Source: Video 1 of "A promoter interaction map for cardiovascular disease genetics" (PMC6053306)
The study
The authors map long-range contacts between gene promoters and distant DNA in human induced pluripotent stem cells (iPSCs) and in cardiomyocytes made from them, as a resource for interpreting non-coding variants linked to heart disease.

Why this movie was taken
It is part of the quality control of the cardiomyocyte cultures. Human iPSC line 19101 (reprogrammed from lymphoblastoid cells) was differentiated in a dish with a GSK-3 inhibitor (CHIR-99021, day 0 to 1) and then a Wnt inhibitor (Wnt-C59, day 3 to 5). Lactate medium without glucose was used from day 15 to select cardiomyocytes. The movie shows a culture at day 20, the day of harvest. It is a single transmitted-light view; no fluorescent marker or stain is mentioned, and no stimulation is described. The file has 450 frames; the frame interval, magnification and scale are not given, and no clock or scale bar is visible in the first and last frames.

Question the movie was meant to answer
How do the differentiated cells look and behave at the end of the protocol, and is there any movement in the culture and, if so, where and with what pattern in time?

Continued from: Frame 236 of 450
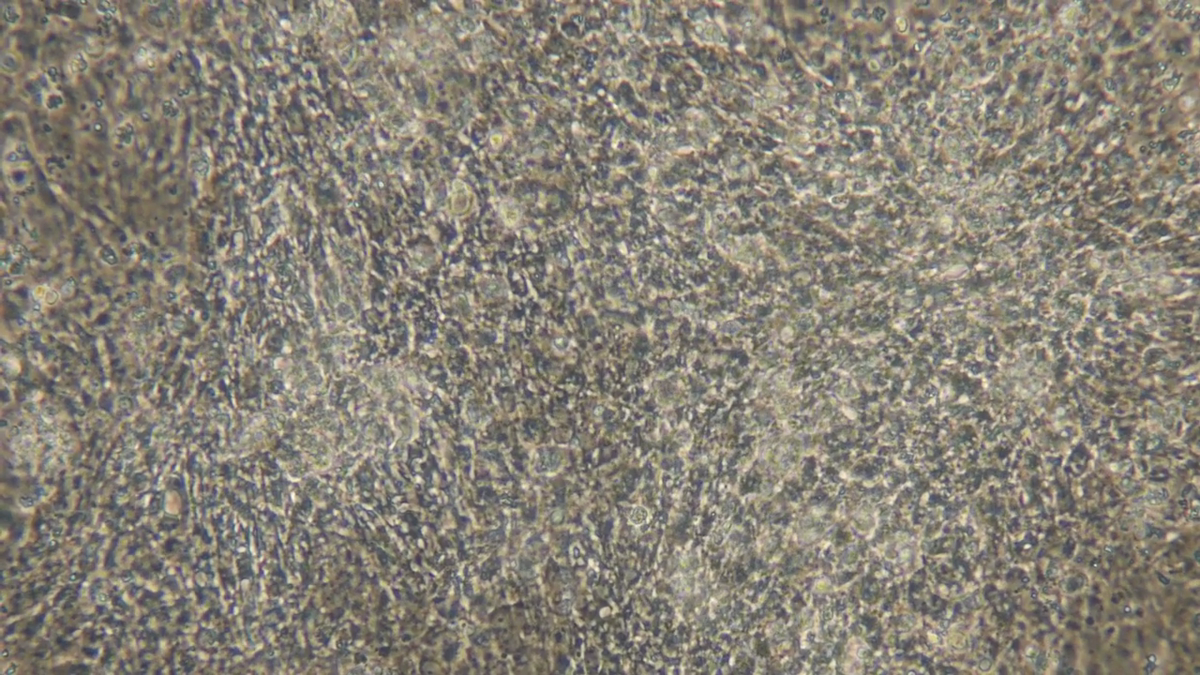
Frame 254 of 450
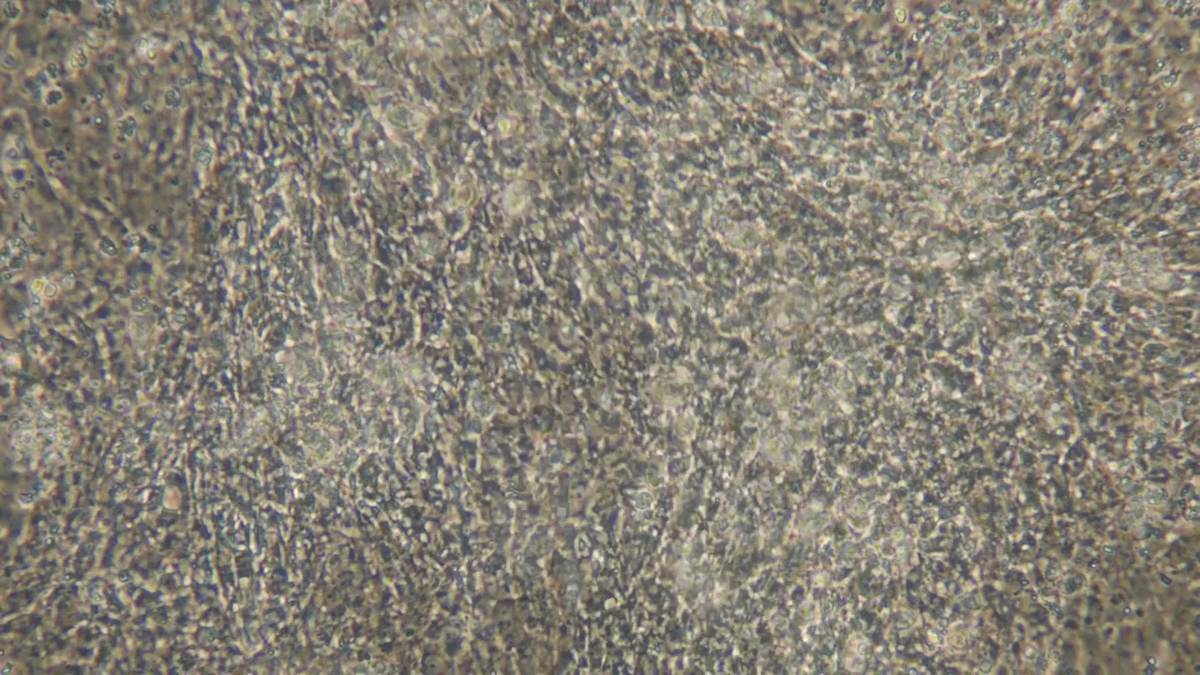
The cardiomyocytes complete their ninth relaxation, rest for a few frames and begin a tenth beat. Right-half cells are still drawn in from frame 236 to about 240. Between about 240 and 247 the central cells and their round passengers make the opposite swing, furthest near 242 to 243. The layer is mechanically quiet only from about 248 to 252. Pacemaker-like cells are probably active then: inward HCN current and small calcium releases that drive sodium-calcium exchange could be carrying their membrane to threshold. Neither is visible here.

The beat starts at 253. By 254 the small refractile body and the bright round cell have shifted together, mainly along the usual axis and also toward the right half, while left-margin cells move much less. The dark-rimmed structure beside the bright round cell blurs, but a ringed structure nearer the upper edge becomes distinct, again favouring tissue lifting or tilting through focus rather than motion smear alone.

Ten onsets keep the cycle at 26 to 27 frames. Returning to the same resting layout suggests that shortening is fully reversed before each beat, with no sign of residual contracture or detachment.

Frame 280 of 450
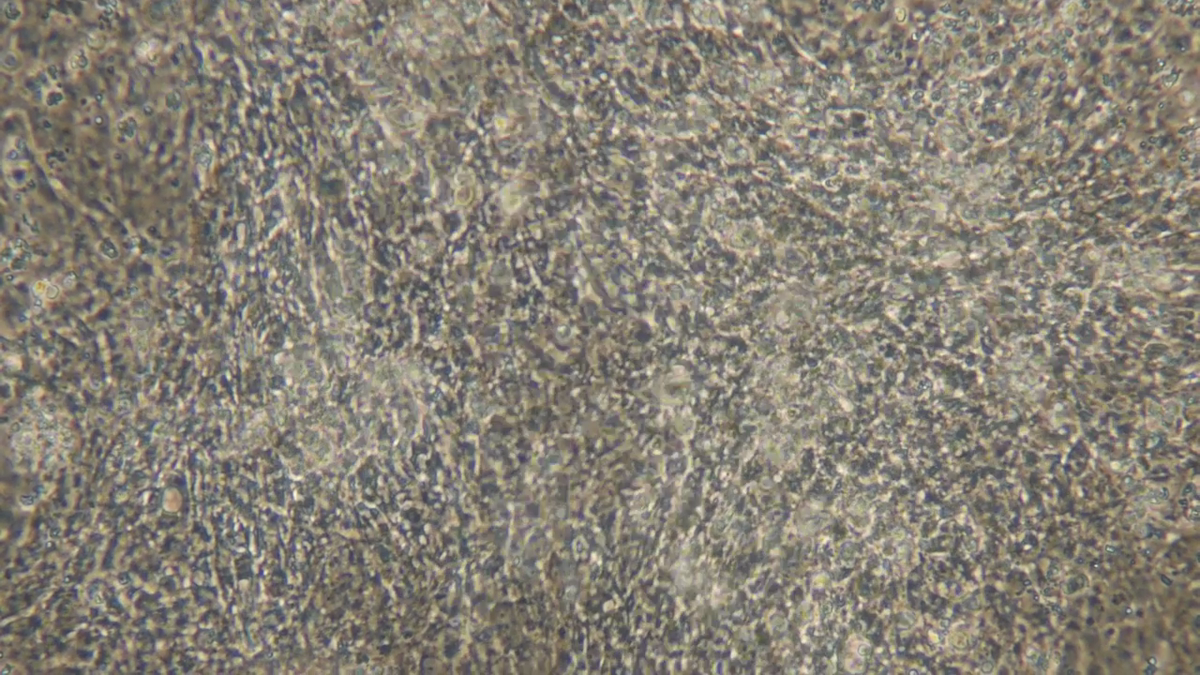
The cardiomyocytes complete their tenth beat, relax in stages and start an eleventh, following almost the same path. By frame 258 the small refractile body has recovered its main-axis shift but sits toward the right half, and it is nearly home by 263. The opposite swing then carries it away from about 267 to 273, furthest near 269. Rest lasts only from about 274 to 278. Probably most crossbridge force collapses early, and the remainder is released unevenly, right half before left half.

At 280, just after the onset at 279, the refractile body and bright round cell are displaced about as far along the main axis as at 254, but with less sideways shift, so this sample falls earlier in the beat. Displacement is largest in the central sheet and falls to about a quarter of that near the far right edge and less at the left margin. The connected tissue must therefore deform rather than slide as a unit. Tissue right of centre is compressed while much of the left half is stretched, which suggests active shortening on one side and passive stretch on the other, though movement alone cannot prove it.

Eleven onsets keep the cycle at 26 to 27 frames.

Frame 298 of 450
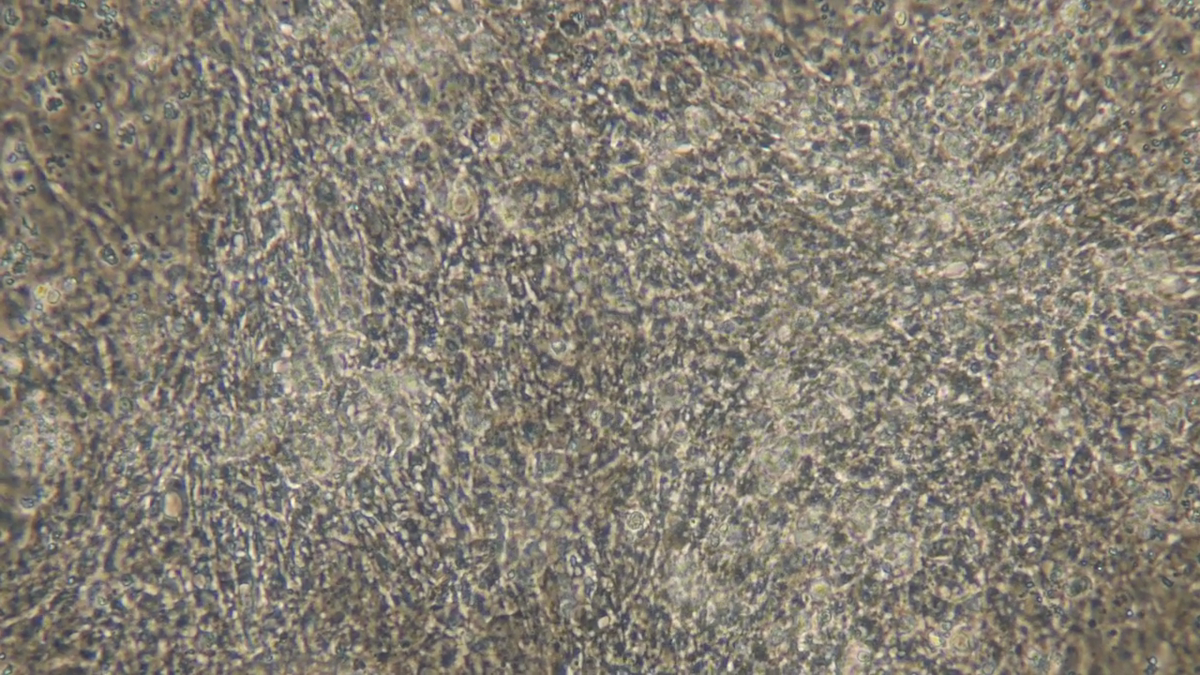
The cardiomyocytes relax from their eleventh beat in two steps, and the second is still under way at frame 298. The fast phase is over by 283, when the small refractile body has regained nearly all of its main-axis shift but sits further toward the right half than at 280. It creeps back through 286 and 289 and is nearly home by 292. The opposite swing then starts at about 294, is furthest near 296, and at 298 has only partly reversed.

Focus recovers with the slow first settling. At 283 the dark-rimmed structure beside the bright round cell is only faintly back, and a pale rounded structure lower in the central sheet is still distinct; by 286 to 289 the first is clear and the second has faded into the layer. The later swing brings no comparable blurring. Most lifting or tilting therefore ends well before the last tension does, probably because only part of the layer still pulls, while slow viscoelastic settling may contribute.

The swing comes at the usual delay of about 17 frames after onset and in the usual direction, so it is more likely part of this relaxation than an irregular extra beat.

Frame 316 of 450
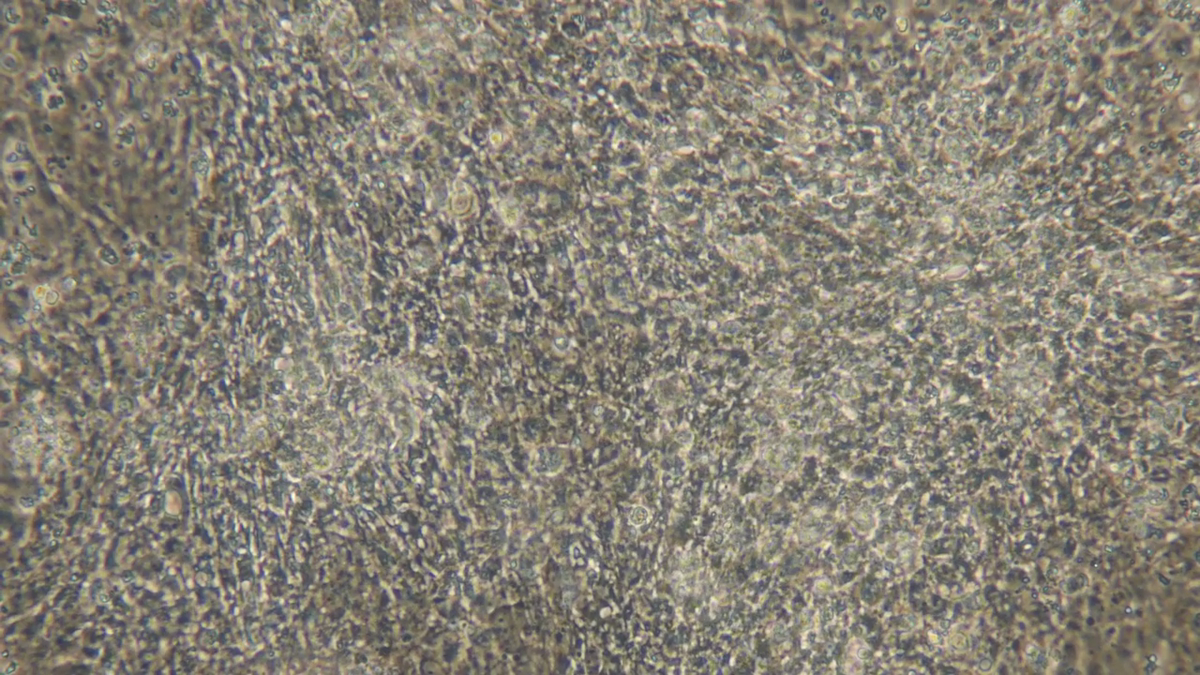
The cardiomyocytes finish the eleventh relaxation, rest and fire their twelfth beat on schedule. The leftover swing ends by about frame 301, the sheet is still to 305, and contraction begins at 306. At 307 the small refractile body is pulled along the usual main axis. By 310 that shift is gone, but the body sits further toward the right half; it drifts back through 313 and is nearly home at 316. Cells further into the right half are still drawn in at 316, so the layer has not relaxed as a whole.

For central cells, the main-axis excursion fits within about four or five frames, under a quarter of the cycle. Their early return does not mean that all tension has gone: strong contraction right of centre and weaker pulls elsewhere can balance there. Some cells probably keep calcium high, or keep crossbridges attached, for longer than others.

At 307 pale rounded cells lower in the central sheet stand out, then recede, again fitting brief lifting or tilting. Twelve onsets, all 26 or 27 frames apart, show no drift in pacemaking.

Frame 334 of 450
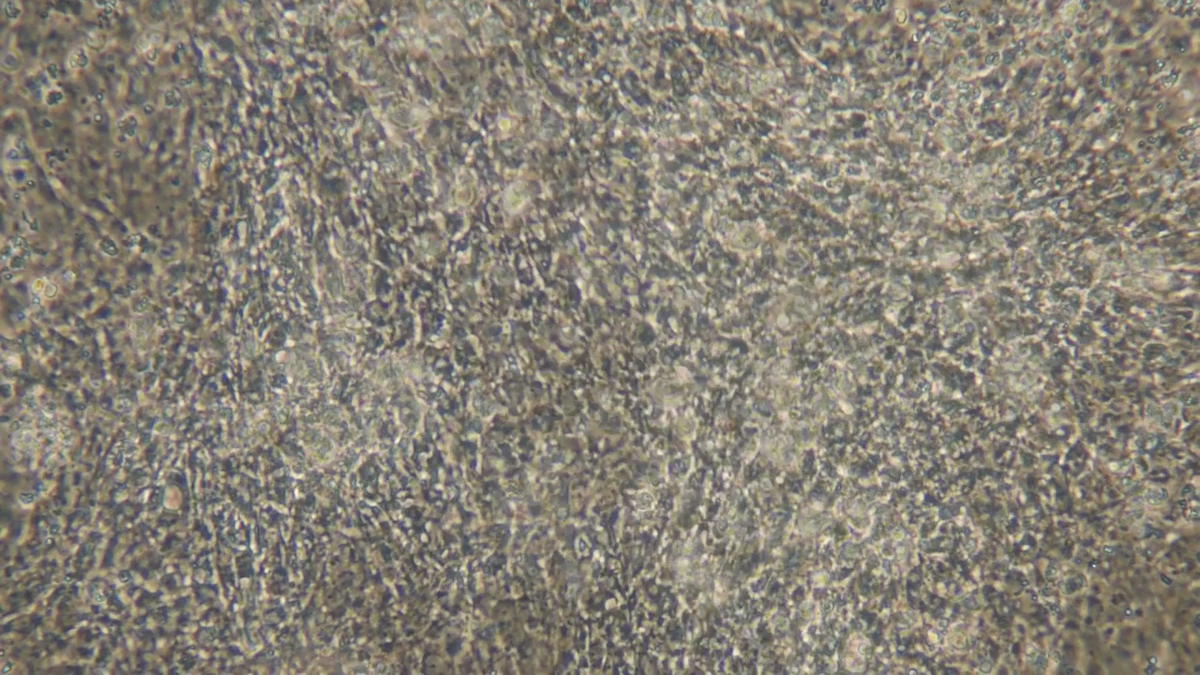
The cardiomyocytes complete their twelfth relaxation, rest briefly and begin a thirteenth beat. The small refractile body is close to its resting position by about frame 319, but from about 320 to 327 it and the central cells make the opposite swing, furthest near 322 to 323. The sheet is still only from about 328 to 332. Cells across the view share this swing, with the right half releasing first, and no patch visibly twitches at a time of its own. One pacemaker therefore probably controls the beating cells in view through gap junctions. Groups excited independently would be expected to drift out of phase, although weak contractions could go unseen.

Contraction begins at 333. By 334 the bright round cell and other passengers have shifted along the main axis and toward the right half, while left-margin cells move much less. As the refractile body blurs, the ringed structure nearer the upper edge becomes distinct, as at frame 254. The same tissue probably lifts or tilts again, pointing to stable anchoring and force distribution.

Thirteen onsets keep the cycle at 26 to 27 frames. Calcium cycling probably recovers fully enough between beats to sustain this pace.

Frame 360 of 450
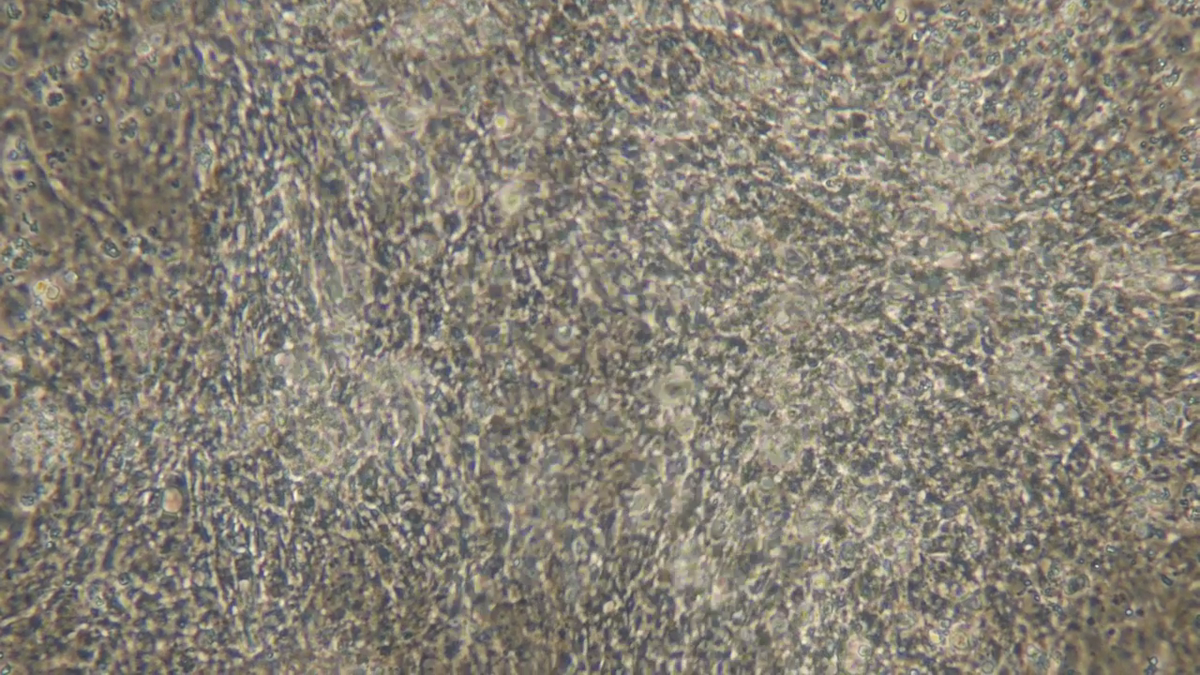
The cardiomyocytes relax from their thirteenth beat in stages and enter a fourteenth. By frame 338 the small refractile body has lost its main-axis shift but sits toward the right half, and a pale rounded cell lower in the central sheet remains distinct. By 343 the body is nearly home and that cell has faded, so lateral settling and flattening again trail the fast recoil. Right-half cells stay drawn in until the opposite swing, from about 347 to 353, furthest near 349. Rest lasts only from about 354 to 358.

Contraction starts at 359. At 360 the refractile body is pulled about as far along the main axis as at 334 but with less sideways shift, so this sample falls earlier in the loop. The lower central tissue is badly softened, as expected while it moves fast. The sideways pull therefore builds after the main pull, which fits cells right of centre that shorten or keep tension later. These samples cannot separate delayed excitation from mechanical lag.

Fourteen onsets keep the cycle at 26 to 27 frames, so pacemaking stays steady.

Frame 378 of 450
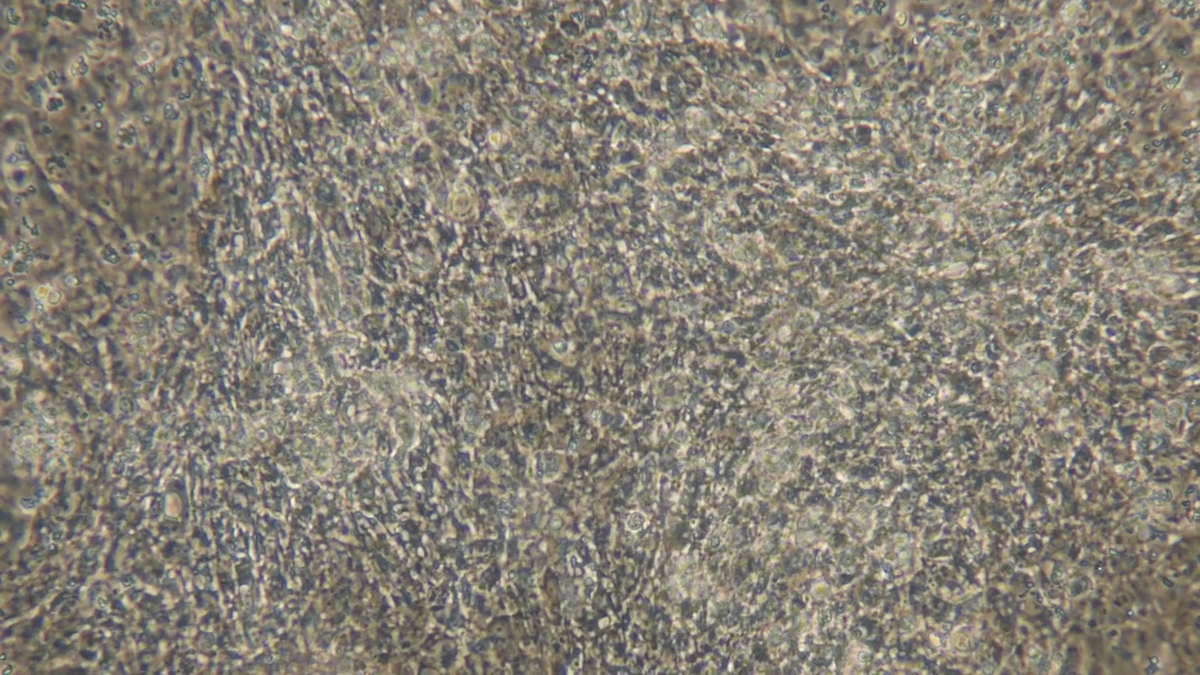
The cardiomyocytes relax from their fourteenth beat, and the order of movement supports the reading that frame 360 caught an early part of the loop. By frame 363 the small refractile body and the bright round cell have lost most of their main-axis shift, yet both have moved further toward the right half. They drift back by 366 and are close to their resting positions at 369. Sideways displacement therefore grows while the main pull collapses, which again favours tension that peaks or fades later in part of the sheet, although uneven anchoring remains possible.

The dark-rimmed structure is faint at 363 and clear by 366 to 369, while the pale rounded cell lower in the centre fades. The tissue is probably flattening back into focus as SERCA removes calcium and crossbridges detach.

The layer is still not relaxed at that point. Right-half cells remain drawn in to about 373, then the opposite swing begins, is furthest near 376, and at 378 is only partly reversed. It has the usual direction and delay, so the rhythm looks undisturbed and the last tension is probably being released, left half after right half.

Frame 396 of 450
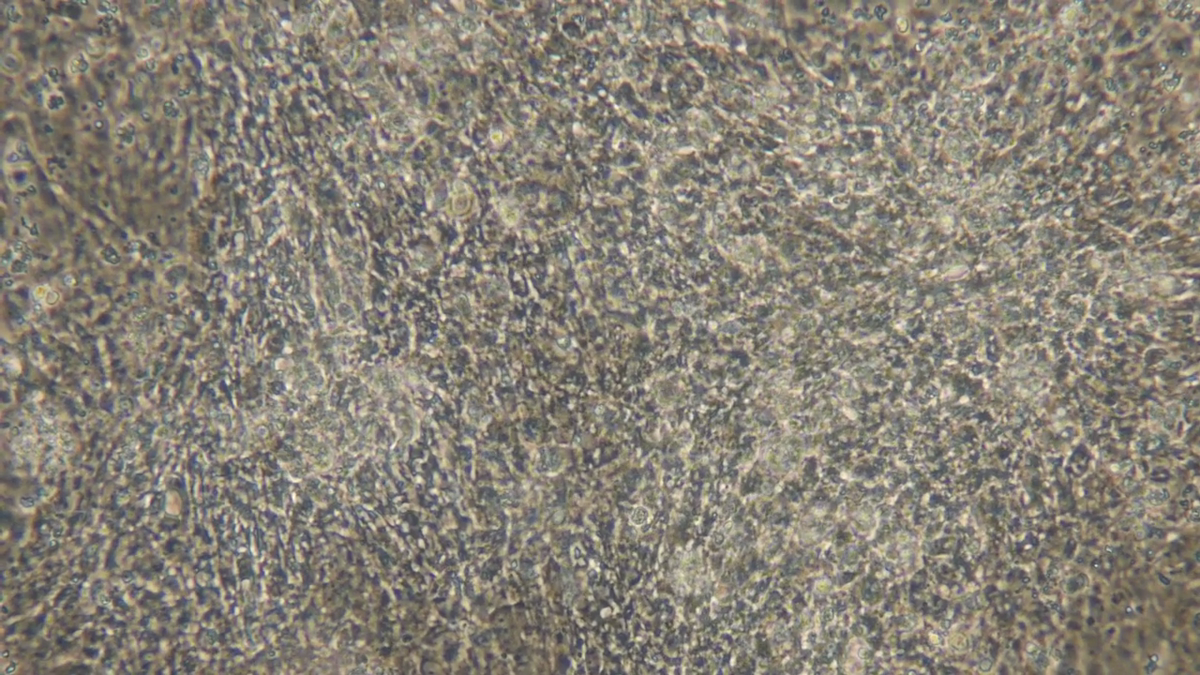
The cardiomyocytes finish the previous relaxation and complete the fast part of a fifteenth beat. The leftover swing ends by about frame 381, the sheet is quiet to 385, and contraction begins at 386. By 387 the bright round cell and the small refractile body have moved together along the main axis, and cells right of centre move nearly as far, while cells at the far right edge and left margin move much less. By 390 that shift has gone, but both passengers sit further toward the right half; they are close to their resting positions at 393 to 396. A pale rounded cell lower in the central sheet stands out during the beat and fades by 396. Right-half tissue is still drawn in at 396, so contraction persists there after the central cells have recoiled.

The fifteen onsets are 26 or 27 frames apart, so one fixed interval of about 26.6 frames fits them. This points to one dominant pacemaker whose diastolic depolarisation repeats reliably and whose excitation is captured each time. Full mechanical relaxation is reached only a few frames before each new trigger, so any large rise in rate would have to shorten the contracted phase.

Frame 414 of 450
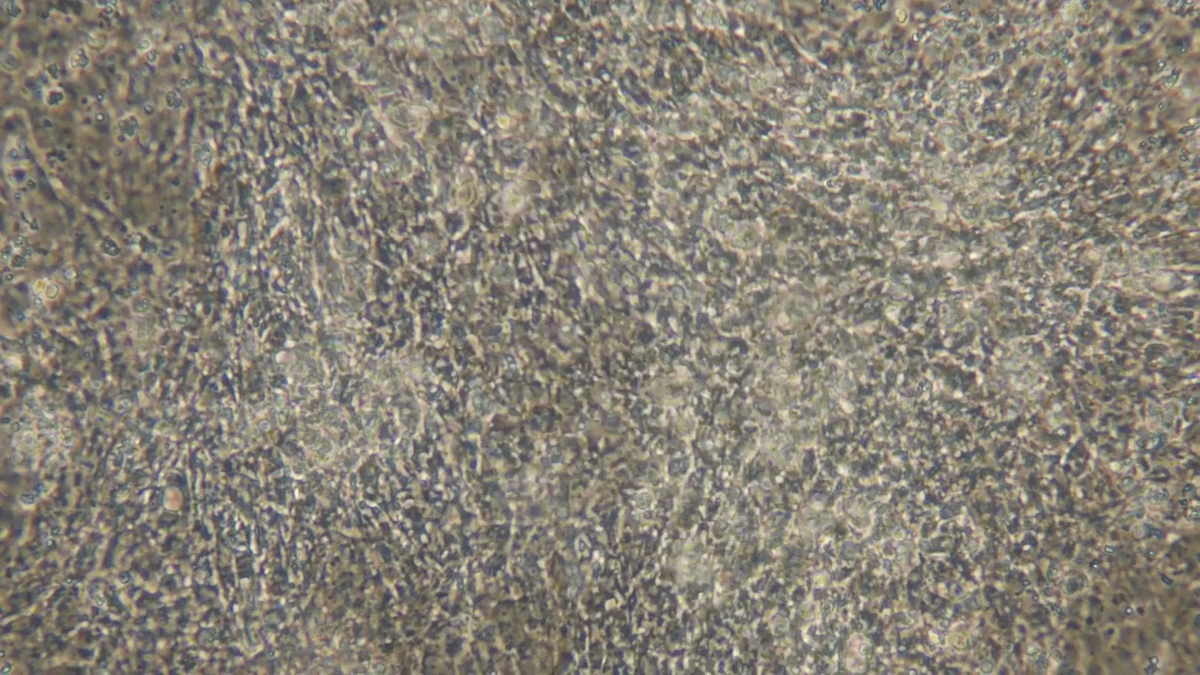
The cardiomyocytes complete their fifteenth relaxation, rest for a few frames and begin a sixteenth beat on schedule. Right-half cells stay drawn in from frame 396 to about 400. From about 400 to 407 the bright round cell, the small refractile body and the cells beneath them make the opposite swing, furthest near 403, and return. The layer is fully quiet only from about 408 to 412. Cytosolic calcium has probably then fallen below the level that engages crossbridges, while pacemaker-like cells drift to threshold.

Contraction starts at 413. By 414 the bright round cell has been pulled along the usual main axis and toward the right half, while left-margin cells move much less. As the refractile body loses focus, the ringed structure nearer the upper edge and pale rounded cells in the lower central sheet stand out, much as at 254 and 334. The same tissue probably lifts or tilts as its neighbours shorten.

The change from rest again takes about two frames, and this onset fits the same interval of about 26.6 frames, so neither pacemaking nor capture shows slowing.

